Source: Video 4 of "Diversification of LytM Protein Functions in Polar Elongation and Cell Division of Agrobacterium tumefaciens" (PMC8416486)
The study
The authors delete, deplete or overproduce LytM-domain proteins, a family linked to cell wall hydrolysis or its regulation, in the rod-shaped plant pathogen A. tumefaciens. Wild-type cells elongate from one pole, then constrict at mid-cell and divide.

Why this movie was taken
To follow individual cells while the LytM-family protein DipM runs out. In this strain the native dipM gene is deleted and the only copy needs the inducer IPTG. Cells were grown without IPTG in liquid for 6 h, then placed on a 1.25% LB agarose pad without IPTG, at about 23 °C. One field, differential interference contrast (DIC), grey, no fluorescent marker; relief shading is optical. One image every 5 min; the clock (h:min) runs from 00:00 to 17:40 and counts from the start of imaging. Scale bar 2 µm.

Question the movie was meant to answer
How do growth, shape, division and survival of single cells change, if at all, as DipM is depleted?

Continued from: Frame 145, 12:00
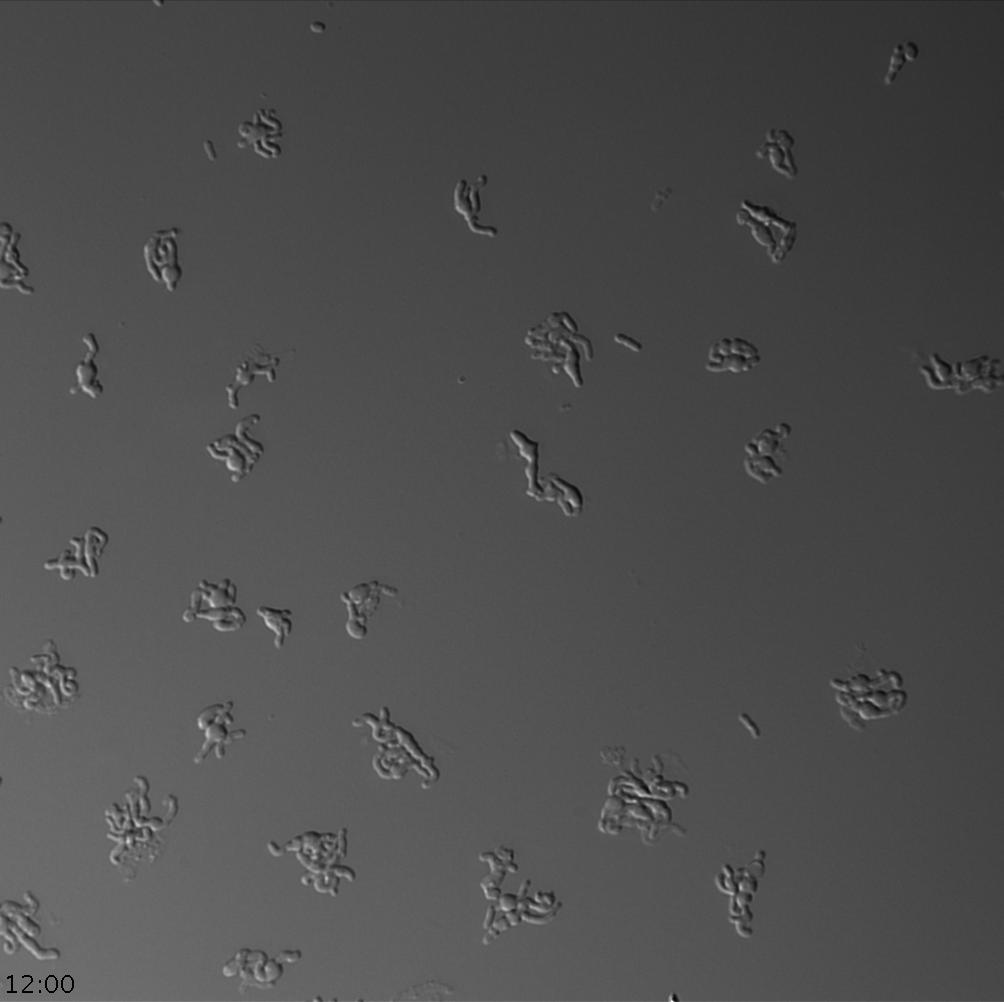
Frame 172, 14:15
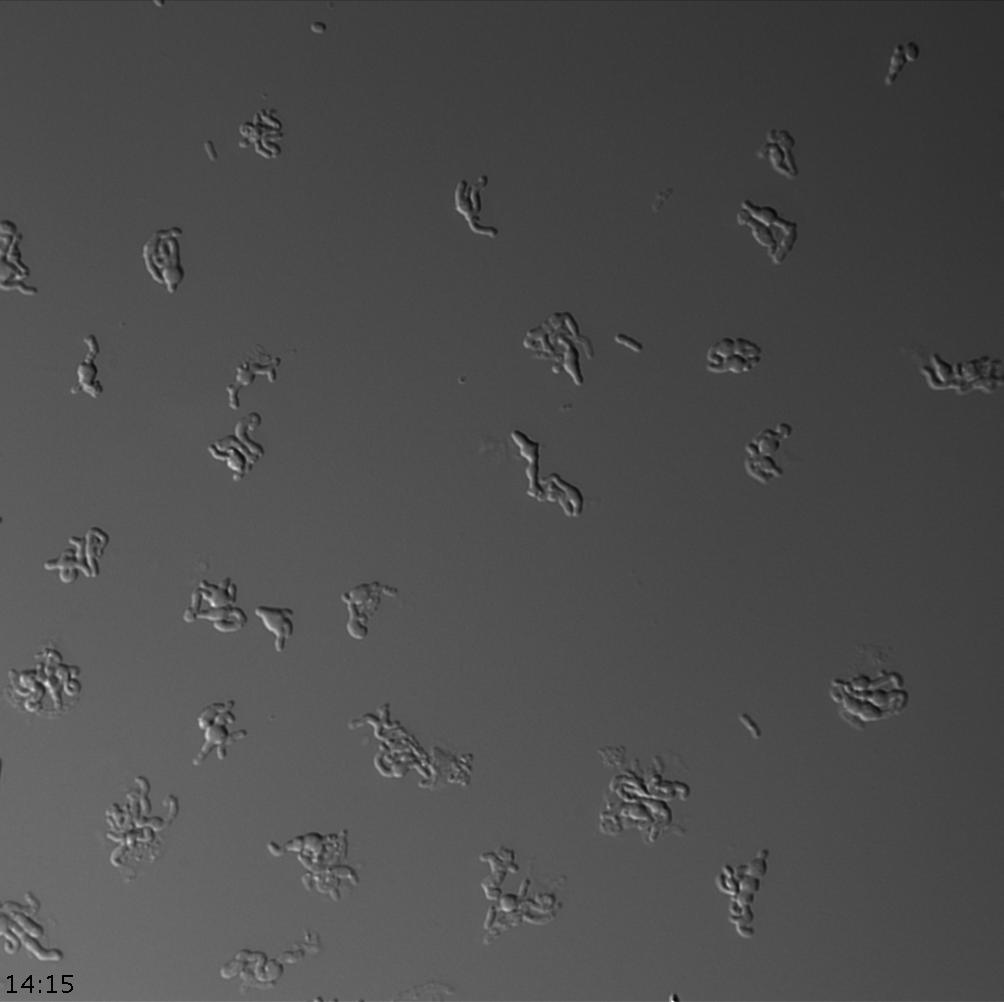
Lysis now outpaces growth, and it strikes some of the compartments that were recently building envelope. The triangular family that was splaying short arms loses firm relief in its lower lobe from about 13:35. A smooth, pale halo spreads there by about 13:50 and is becoming granular by 14:15, while the upper body stays sharp. This repeats the earlier smooth-to-granular sequence, consistent with an envelope ballooning or contents spilling before the remains collapse. Another family's knob-tipped arm breaks into fragments at about 13:15.

The most violent failure follows visible growth too. One long arm puts out hooked, knobby tips from 12:50 and is firm at 14:00; at 14:05 the tips have become a granular patch and the arm is creased. Its wall probably failed suddenly under turgor, with the newest tips as a likely weak point. The largest knobby family also loses pale edge lobes in single steps, at about 12:25 and 14:00.

A few survivors still enlarge: one small three-pointed group fills out into a broad, smooth body, and a lobed family thickens its upper arm, so wall expansion continues without normal rod shape. Most other groups no longer gain area. One isolated rod keeps fading while the other two hardly change, and DIC alone cannot show whether they are alive.

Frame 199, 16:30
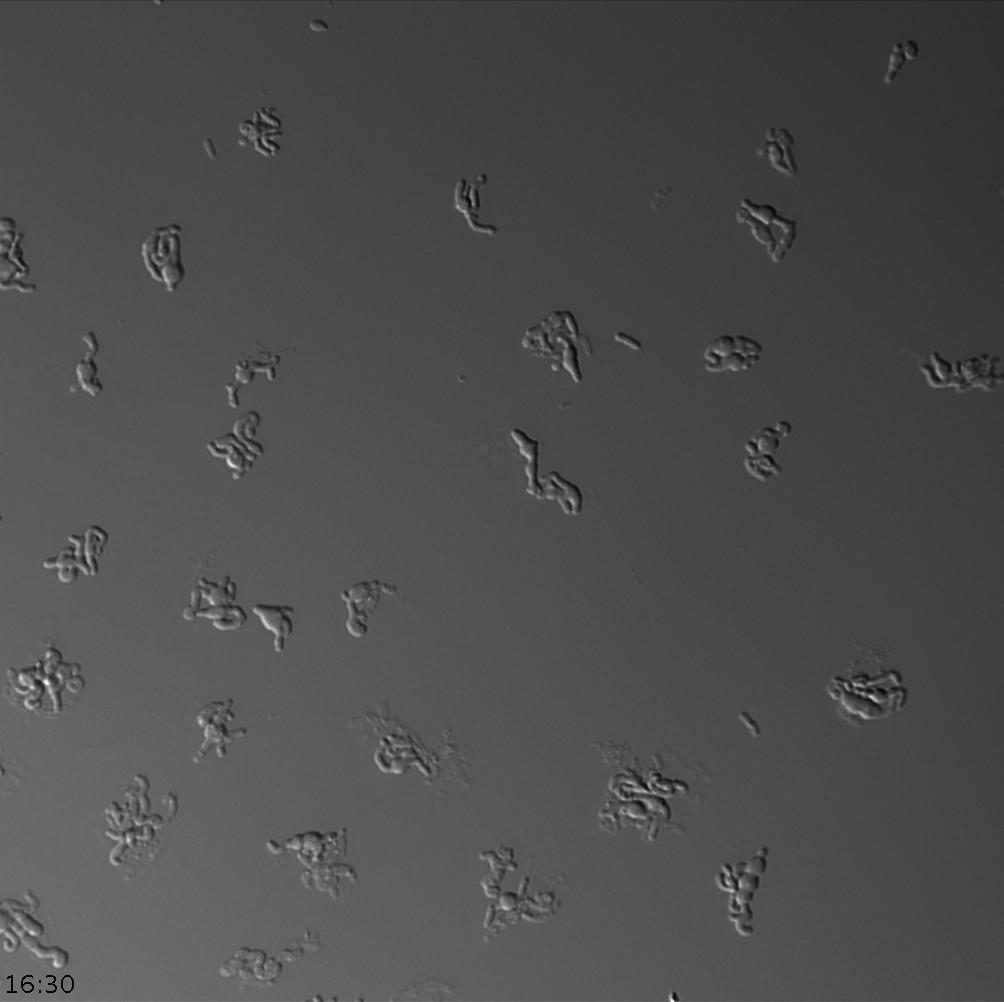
Most families have stopped enlarging, while envelope failure continues in scattered compartments. The family whose long arm was creased at 14:05 still has its upper arms at 15:00; by 15:20 they have become wispy remnants, while its lower coil stays in firm relief. This again fits sudden wall failure in one sealed compartment. The same family's older granular patch also breaks into faint wisps by the end, so lysed remains continue to come apart, perhaps through wall enzymes acting without new synthesis. Debris from a cell lying mostly outside the field bursts into view at 14:30 and then fades.

Limited expansion persists and ends in spheres: one fan-shaped family enlarges its top and side lobes into round bulbs, and a long arm near the corner gains a rounded tip. Turgor is probably stretching wall that no longer holds a rod shape.

Against this trend, one small oval cell near the field's edge, separate from the three isolated rods and unchanged for some 15 hours, begins to lengthen at about 16:00 and shows a short extension at one end by 16:30. The three isolated rods keep their outlines, though one has lost about 30% of its peak relief. Firm relief elsewhere suggests retained contents, but survival cannot be tested without restoring DipM or checking viability.

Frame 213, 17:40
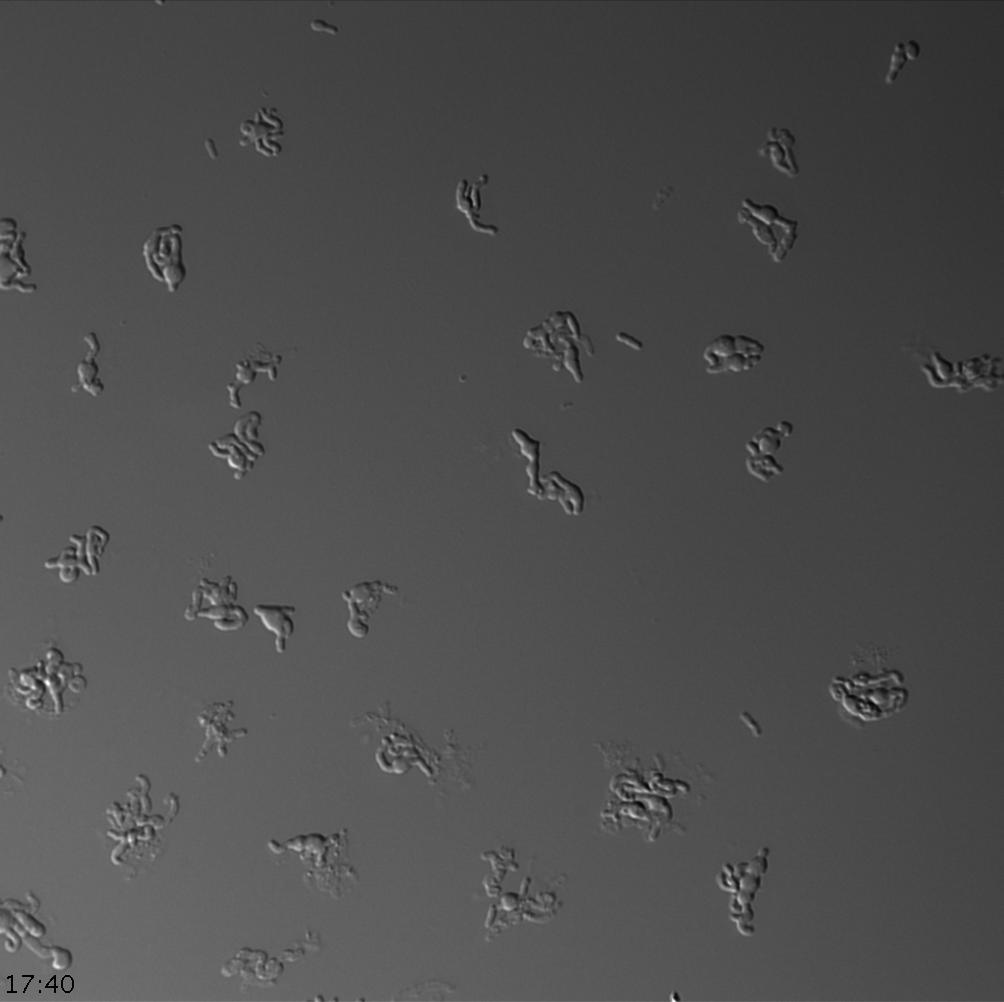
Lysis continues among the deformed families, yet the small oval cell near the field's edge that woke at about 16:00 keeps growing. It lengthens from about 2 to 3.3 µm in 70 minutes, roughly 1.1 µm per hour, by drawing out a narrower extension from one end, as expected for polar growth. Rods in the first hour of the movie elongated about as fast. The pad therefore still supports growth, which weakens nutrient limits or drying as general reasons for the arrest. This cell may have left dormancy late or retained or regained some DipM function; DIC cannot tell.

The other clear enlargement is the rounded tip of the long corner arm, which balloons into a sphere, probably as turgor stretches poorly constrained wall. The shaft behind it loses relief by about 17:15, so it may be a separate failing compartment or may be losing contents into the tip. Elsewhere, one family's pale lower lobes collapse into granules by about 17:05, and a small knobby group loses its smooth body after 17:15, while adjoining parts persist. One large family's lower arms crease at about 17:35.

Over the movie, growth outlasts orderly daughter separation and rod shape, and envelope failure follows, consistent with DipM coordinating septal wall cutting. Without an IPTG-supplied control here, that link remains inferential.

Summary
*A. tumefaciens* keeps its rod shape by adding wall at one pole, then switching synthesis to mid-cell, where septal wall must be built and cut together. DipM probably helps regulate that cutting: in Caulobacter it stimulates several wall-cutting enzymes, and its loss causes filaments, membrane blebs and ectopic poles [PMC10336132]. At 00:00, after 6 h without IPTG, most cells are still short rods, and by 00:55 they elongate and constrict. By 03:10 many have become Y-shaped groups, forks or fans, with new tips near division sites. From about 04:15 arms bulge and tips round up, so control of cell width is failing too. The first probable lysis comes at about 06:30; from about 08:10 it recurs, often within one 5-min step, usually removing one part of a family while the rest stays firm. By 14:15 granular remains lie beside several families. At 17:40 many deformed survivors are static, a few have ballooned, and one small isolated cell is growing. Synthesis thus outlasts orderly separation, and turgor probably ruptures the unbalanced wall.

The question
Partly answered. As DipM is depleted, cells keep growing for hours but lose division and shape control. The typical family gains about 60% in footprint from 03:10 to 05:25, then about 34%, 17% and 10% in the next three intervals, and almost nothing after 12:00. Survival falls in patches from about 06:30, though many parts keep firm relief. In the study's wild-type movie, early pairs also slide and fork, but by 7 h they form compact patches of separate, even rods without the bulbs or debris seen here. The early forks are therefore weak evidence of a defect; the persistent branched families, bulbs and lysis are stronger. The cause is less clear: there is no IPTG-supplied control, DipM level is unmeasured, and DIC shows neither septal closure nor viability, so true branches, split poles and attached daughters cannot be separated.

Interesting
1. One oval cell stays unchanged for over 15 h, then from about 16:00 grows a narrow extension at roughly 1.1 µm per hour, as fast as rods did at the start. It could be a late-waking dormant cell, or a suppressor or inducer-independent mutant. The regrowth is clear, its cause unknown. Recover and sequence such cells, and measure DipM.

2. Three isolated rods never deform: two roughly double in length by 03:10, then stop without dividing or bulging, and the third never grows. One of the doubled rods later loses about 30% of its relief, from about 08:30 on, while the other keeps it. Early arrest may spare cells from damage, or they may be dead or slowly dying. I am confident of the growth and fading, not of protection. Test with a viability dye, fluorescent D-amino acids and IPTG restoration.

3. Lysis usually spares neighbouring parts, as between 08:10 and 14:05. Inner membranes may have sealed while wall or outer membrane stayed joined. I am moderately sure, since fully separated neighbours would look similar. Test by photobleaching cytoplasmic and periplasmic fluorescent proteins, and by cryo-electron tomography of junctions.

